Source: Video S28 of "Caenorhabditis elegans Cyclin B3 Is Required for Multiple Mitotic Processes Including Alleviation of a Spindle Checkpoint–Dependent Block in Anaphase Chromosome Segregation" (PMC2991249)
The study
The authors deplete the cell cycle regulator CYB-3 from C. elegans by feeding worms double-stranded RNA (RNAi), alone or together with other proteins, and film or stain the early embryos to test what CYB-3 does in cell division.

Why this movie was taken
It is part of a set comparing the behaviour of the microtubule motor dynein between RNAi treatments. This is a one-cell embryo from a hermaphrodite of strain OD203 treated with RNAi against both cyb-3 and mdf-1 (MDF-1 is the worm Mad1, a spindle assembly checkpoint protein). Green is GFP::DHC-1, the tagged dynein heavy chain. The strain also carries mCherry::histone H2B to mark chromosomes, but that channel does not appear here; a companion movie is captioned as showing dynein and chromosomes. Single panel, spinning disk confocal, 60x lens. The methods give 30 s between images and 1 µm z-sections for live imaging; no clock or scale bar is seen in the two frames checked. Playback is 2.5 frames per second.

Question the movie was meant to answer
Where is dynein heavy chain in the embryo during the first mitosis when both CYB-3 and MDF-1 are depleted, and does its location change over time?

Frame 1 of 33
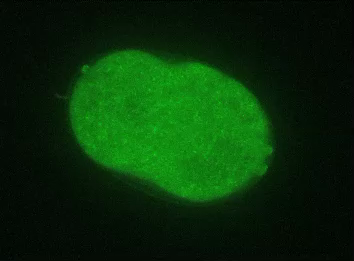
This is a one-cell *C. elegans* embryo, in which egg and sperm pronuclei meet before the first mitotic spindle forms. Cytoplasmic dynein, followed here by its GFP-tagged heavy chain, walks toward microtubule minus ends. In normal embryos it helps bring the pronuclei together, works at the nuclear envelope and centrosomes, pulls on astral microtubules from the cortex, and loads onto kinetochores in mitosis, where it helps strip checkpoint proteins after attachment. CYB-3 activates CDK-1 to drive mitosis, while MDF-1 is needed for the checkpoint that delays anaphase. Removing both asks where dynein goes without CYB-3 when that checkpoint cannot act.

The embryo is still before mitosis, in the pronuclear stage: its cortex is indented on opposite sides near mid-length, which fits the pseudocleavage furrow, a transient actomyosin constriction that normally relaxes before mitosis. Dynein is spread through the cytoplasm as a diffuse pool with fine puncta and shows no clear enrichment at the cortex or on nuclear envelopes. Of two vague dimmer areas, one in each half, only the one away from the paired surface bodies is a pronucleus: the companion histone movie of this same embryo shows an uncondensed nucleus there and none in the other half in this plane. The paired bodies carry almost no histone and are probably cortical blebs, whereas the small body beside the opposite end is histone-rich and is a polar body. Polar bodies usually mark the anterior, but one position alone does not settle the axis.

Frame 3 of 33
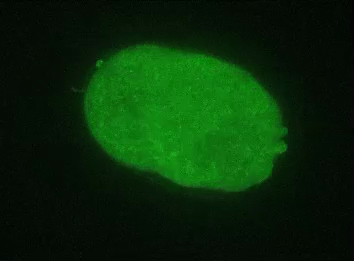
The embryo is relaxing its mid-length constriction. The indentation on one side shallows and is almost smooth by now, while the opposite one persists as a weaker notch. Over about a minute, if the stated 30 s interval applies, a cytokinetic furrow would be expected to deepen, so this strengthens the pseudocleavage reading. Underneath, cortical actomyosin is probably losing contractility as the zygote moves toward mitosis, although myosin is not labelled here.

Dynein has not clearly relocalised: it remains mostly cytoplasmic, with no centrosomal, spindle or convincing nuclear-envelope enrichment. Puncta look somewhat more clustered near the remaining notch, but this could be a change of focus or cytoplasmic flow and needs to persist before it means recruitment. The dim area in the half bearing the paired bodies recurs, but the histone movie of this embryo shows no nucleus there in this plane, so it is cytoplasm with less dynein. The pronucleus lies in the other half, about a quarter of the length from that end, and excludes dynein so weakly that it is hard to see in the dynein signal alone.

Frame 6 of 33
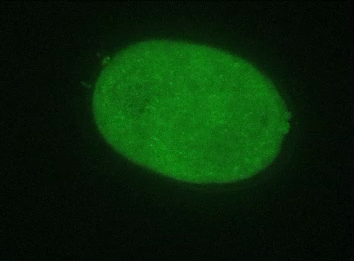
The embryo has almost finished relaxing its pseudocleavage constriction while its chromosomes start to condense. The remaining notch shallows mainly at the start of this interval and then stays nearly smooth, leaving an oval cell with no furrow returning, so this was not cytokinesis. The crumpled cortex beside the paired bodies also smooths and the bodies flatten toward the surface, which fits a general fall in actomyosin tension and cortical ruffles rather than polar bodies. In normal zygotes ruffling persists longest anteriorly, so that end is probably anterior, although the polar body at the other end argues the opposite way.

Dynein remains a cytoplasmic pool with scattered puncta. The clustering near the old notch weakens as the notch goes, so it gives little support for recruitment. The dim area away from the paired bodies is now the clearer one, and it is the pronucleus: the histone movie of this embryo shows its chromatin resolving into threads here, as in prophase. A second, much paler nucleus lies behind it, nearer the cell end, so the two pronuclei have probably already met. The pair barely moves and has no bright dynein rim.

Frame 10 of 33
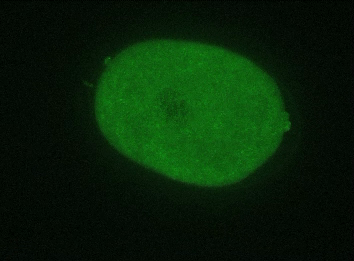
The embryo is moving its joined pronuclei inward. The dynein-poor area in the half away from the paired bodies shifts stepwise toward the cell centre, by about a sixth of the embryo's length in roughly two minutes, if the stated 30 s interval applies. In the histone movie of this embryo it coincides with the nucleus whose chromosomes are condensing, while the paler second nucleus trails just behind, so this is a pair centring rather than one pronucleus crossing the cell. The paler one is probably the sperm's, because in a companion embryo depleted of CYB-3 alone the paternal chromatin also lags in condensation. In normal zygotes dynein drives such movements along microtubules, so some motor activity probably remains here.

Dynein still forms no bright rim around the pair and no centrosomal foci. One bright punctum beside it appears midway and vanishes, so it is not stable recruitment. The cell's slight dimming is probably bleaching. A pair that starts near one end and moves to the centre suggests that this starting end is posterior, where pronuclei normally meet.

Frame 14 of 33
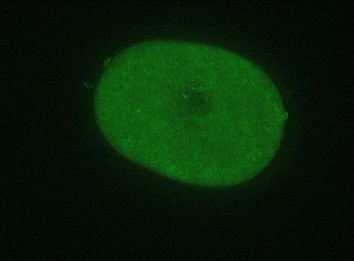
The embryo keeps carrying its joined pronuclei inward. The dynein-poor area reaches the cell centre and slightly passes it, advancing about a ninth of the embryo's length in roughly two minutes, if the stated 30 s interval applies. The steady direction, matched by the chromosomes in the histone movie of this embryo, supports real transport over focus drift, probably along microtubules. The paler nucleus stays attached to the trailing side, so this is centring of a pair; its chromatin still shows no threads while its partner's chromosomes are fully condensed.

Dynein now shows the first hint of local accumulation. Small puncta lie along the margin of this area, first on its leading side, then on its upper and trailing edge. They recur across successive frames, so they are more convincing than the single punctum noted earlier, and may be dynein on the nuclear envelope or near a centrosome. They shift position, form no complete rim and mark no paired poles. Most dynein remains cytoplasmic and the condensed chromosomes still carry less than the surrounding cytoplasm, so kinetochore loading has not begun.

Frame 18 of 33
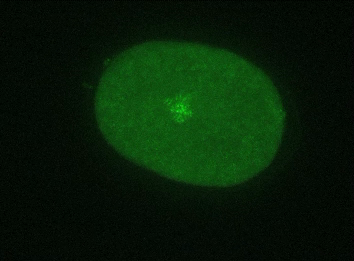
The embryo enters mitosis, and dynein loads onto its chromosomes. The dynein-poor nuclear area fades and is lost first, as expected when the nuclear envelope breaks down and lets cytoplasm in. Dynein then gathers, within about a minute at the stated interval, into a cluster of puncta and short streaks. The cluster lies just off the cell centre, on the side away from the paired bodies, because the chromosomes slip back that way by almost a tenth of the length. By the end it is more compact, with brightest points about twice the cytoplasm, as the chromosomes draw together.

The histone movie of this embryo shows the cluster lying on condensed chromosomes. Dynein also covers a paler patch of chromatin beside them, probably the poorly condensed set from the second pronucleus. Worm chromosomes are holocentric, so kinetochores along their length would give many puncta and streaks. Dynein on microtubules among the chromosomes remains possible, but loading through the RZZ–Spindly pathway known from other work (PMC5818066) is the likeliest route. This depleted embryo can therefore still load it. No chromosome separation is visible yet.

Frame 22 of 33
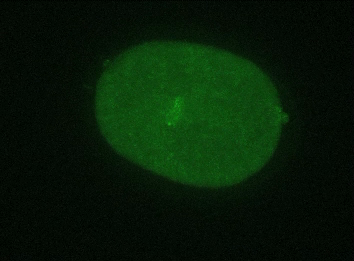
The embryo congresses its chromosomes into a metaphase plate. The dynein cluster, loose and patchy at first, narrows over about a minute (at the stated interval) into a compact band lying roughly across the cell's long axis. Spindle microtubules probably align the chromosomes while dynein sits along their holocentric kinetochores; the histone band has the same place and tilt, which supports the kinetochore reading and implies a spindle roughly along the long axis, though its poles remain unmarked. A thin, curved dynein strand juts from the cluster early and is gone by the next frame. Histone follows the same strand, so it is a late-aligning chromosome with dynein along its length, not a microtubule bundle.

Dynein over the chromosomes peaks as the band forms and then weakens faster than the cytoplasm, while the histone plate stays compact, so neither bleaching nor loss of focus explains the decline. Kinetochores may be shedding dynein as they attach, as in normal mitosis. One brighter punctum lingers at the band's end, beside the paler chromatin, which may be slower to attach. The chromosomes remain a single plate, so anaphase has not begun. A small bleb also appears at the end where the paired bodies sat, of unknown significance.

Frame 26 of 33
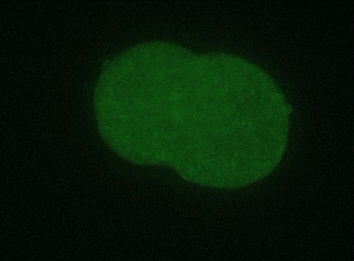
The embryo enters anaphase and starts cytokinesis almost together. The dynein band narrows to a thin line, fades over the next frame or two and merges into the cytoplasm while the histone movie of this embryo still shows one compact plate. In the next frame that plate has split into two parallel masses about a tenth of the embryo's length apart. Sisters therefore separate after most dynein has left the kinetochores, and they carry almost no dynein, which is why the split is invisible in the dynein signal alone.

Just as dynein is lost, the cortex indents on opposite sides and the cell lengthens slightly. The plane joining the two indentations lies close to the old plate and shares its tilt, so spindle signals, probably through RhoA, are likely positioning an actomyosin ring. Unlike pseudocleavage, this furrow deepens. Dynein loss with sister separation argues against prolonged arrest and fits exit without an effective MDF-1 checkpoint.

The furrow is slightly nearer the end away from the paired bodies. Normal zygotes cleave off a smaller posterior cell, so this supports that end as posterior, despite its polar body; posteriorly placed polar bodies do occur at low frequency in wild type (PMC4154684).

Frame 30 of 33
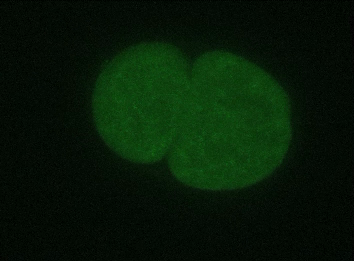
The embryo divides its cytoplasm while its sister chromatids move apart. The contractile ring, probably actomyosin driven by RhoA, draws the cortex in from both sides and rounds up two unequal lobes. Ingression is fast over about the first minute at the stated interval, then the visible clefts change little. The ring may be slowing, or closely pressed membranes may hide further closure, since cytoplasmic signal still spans the middle and I cannot call division complete. In the histone movie of this embryo the two chromatin masses move from about a tenth to a fifth of the embryo's length apart, one in each lobe, with no bridge detected between them in this plane at the end. The lobe away from the paired bodies is smaller, about two fifths of the cell's area in this plane, which supports that end as posterior and suggests that polarity still offsets the cleavage plane.

Dynein stays mostly cytoplasmic, with transient puncta. It does not return to the chromosomes, as expected once mitotic kinetochores disassemble, and it shows no stable enrichment at the furrow or at spindle poles. Vague dynein-poor patches in the larger lobe lie away from its chromatin mass, so they are not a reforming nucleus.

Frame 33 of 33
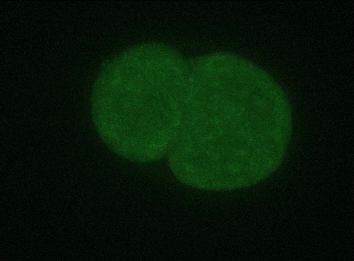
The embryo is probably finishing its first division, with the two daughters pressing together and each reforming a nucleus. In the histone movie of this embryo the chromatin masses stay one on each side, move slightly further apart, and turn paler and broader, as expected when chromosomes decondense. A faint curved boundary emerges between the lobes, bowing from the smaller presumptive posterior cell into the larger one. The cleft on one side becomes shallower, while the opposite one stays open. Furrow regression could also make a cleft shallower, but the chromatin masses are well apart and the emerging boundary favours adhesion and flattening of the cells. Closure still cannot be proved in one plane.

Dynein forms weak puncta along this boundary over the last few frames. This may be early recruitment to the cell contact, but the puncta are not clearly stronger than those scattered through both cells.

No mitotic plate or rimmed nucleus appears, and the reforming nuclei show no dynein enrichment. Across the movie, dynein loads onto chromosomes, probably at kinetochores, and leaves by the time sisters separate, so its mitotic localisation is transient under double depletion.

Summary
Dynein mostly fills the cytoplasm of this zygote and concentrates on mitotic chromosomes only briefly. Times assume 30 s per frame. The companion histone movie shows the same embryo frame for frame and identifies the structures. From 0 to 2.5 min (frames 1–6) the pseudocleavage furrow relaxes and chromosomes begin to condense. From about 2.5 to 6.5 min a joined pair of pronuclei, one well condensed and one pale, moves from a quarter of the length to the cell centre. By 8.5 min (frame 18) the nuclear envelope has broken down and dynein covers the chromosomes. It peaks as the plate forms (frame 20, 9.5 min) and has nearly gone by frame 25. Sisters are apart by frame 26 (12.5 min) as the furrow cuts in. By 16 min (frame 33) two unequal lobes are pressed together, each with a reforming nucleus.

The smaller lobe, the furrow offset and the starting place of the pronuclear pair all lie away from the paired cortical bodies, so that end is probably posterior. A polar body sits there too, which is unusual but occurs at low frequency in wild type (PMC4154684).

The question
Dynein's location does change: cytoplasmic before mitosis (frames 1–14), on chromosomes from frame 17, strongest around frames 18–20, then lost by frames 25–26 and cytoplasmic afterwards. It overlaps histone throughout its mitotic phase, which supports kinetochores, although a kinetochore marker is still missing.

The other movies help. In the control and *mdf-1* embryos dynein fills the spindle region and then the poles, at up to about 1.5 times the cytoplasm. In the *cyb-3* embryo it sits on the chromosomes at about twice the cytoplasm and stays there for at least 10 min, to the movie's end, even as a furrow forms. The double depletion thus resembles *cyb-3* loss in where dynein loads and how strongly, but losing MDF-1 as well is accompanied by dynein release and sister separation. This agrees with reports that *cyb-3* embryos block before anaphase through failed dynein-dependent checkpoint removal, and that losing MDF-1 lifts the block but leaves a delay (PMC3411242). One embryo per condition cannot show how variable this is or how complete the RNAi was.

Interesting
1. The poorly condensed chromatin, probably paternal, also gathers dynein (frames 17–22), and a bright punctum lingers beside it as the plate loses dynein. Kinetochores might assemble without full condensation, and attach later there. Confidence is moderate for the overlap, low for the delay. Marking paternal chromosomes together with a kinetochore protein would test it.

2. The embryo shows no dynein at paired spindle poles, although the control and *mdf-1* embryos do, and its chromatin masses are only about a fifth of the length apart by frame 30. CYB-3 might promote polar dynein and spindle elongation, but focus could hide poles. Confidence is low. Full z-stacks with a centrosome marker, compared across the treatments, would test it.

3. The embryo still divides unequally, with the smaller lobe about 40% of the area in this plane (frames 30 and 33) and beside the polar body. Polarity and spindle displacement may survive the depletion, with the polar body simply misplaced, or the axis may be reversed. I am fairly sure of the size difference, less sure of the axis. PAR-2 and tubulin markers would test it.

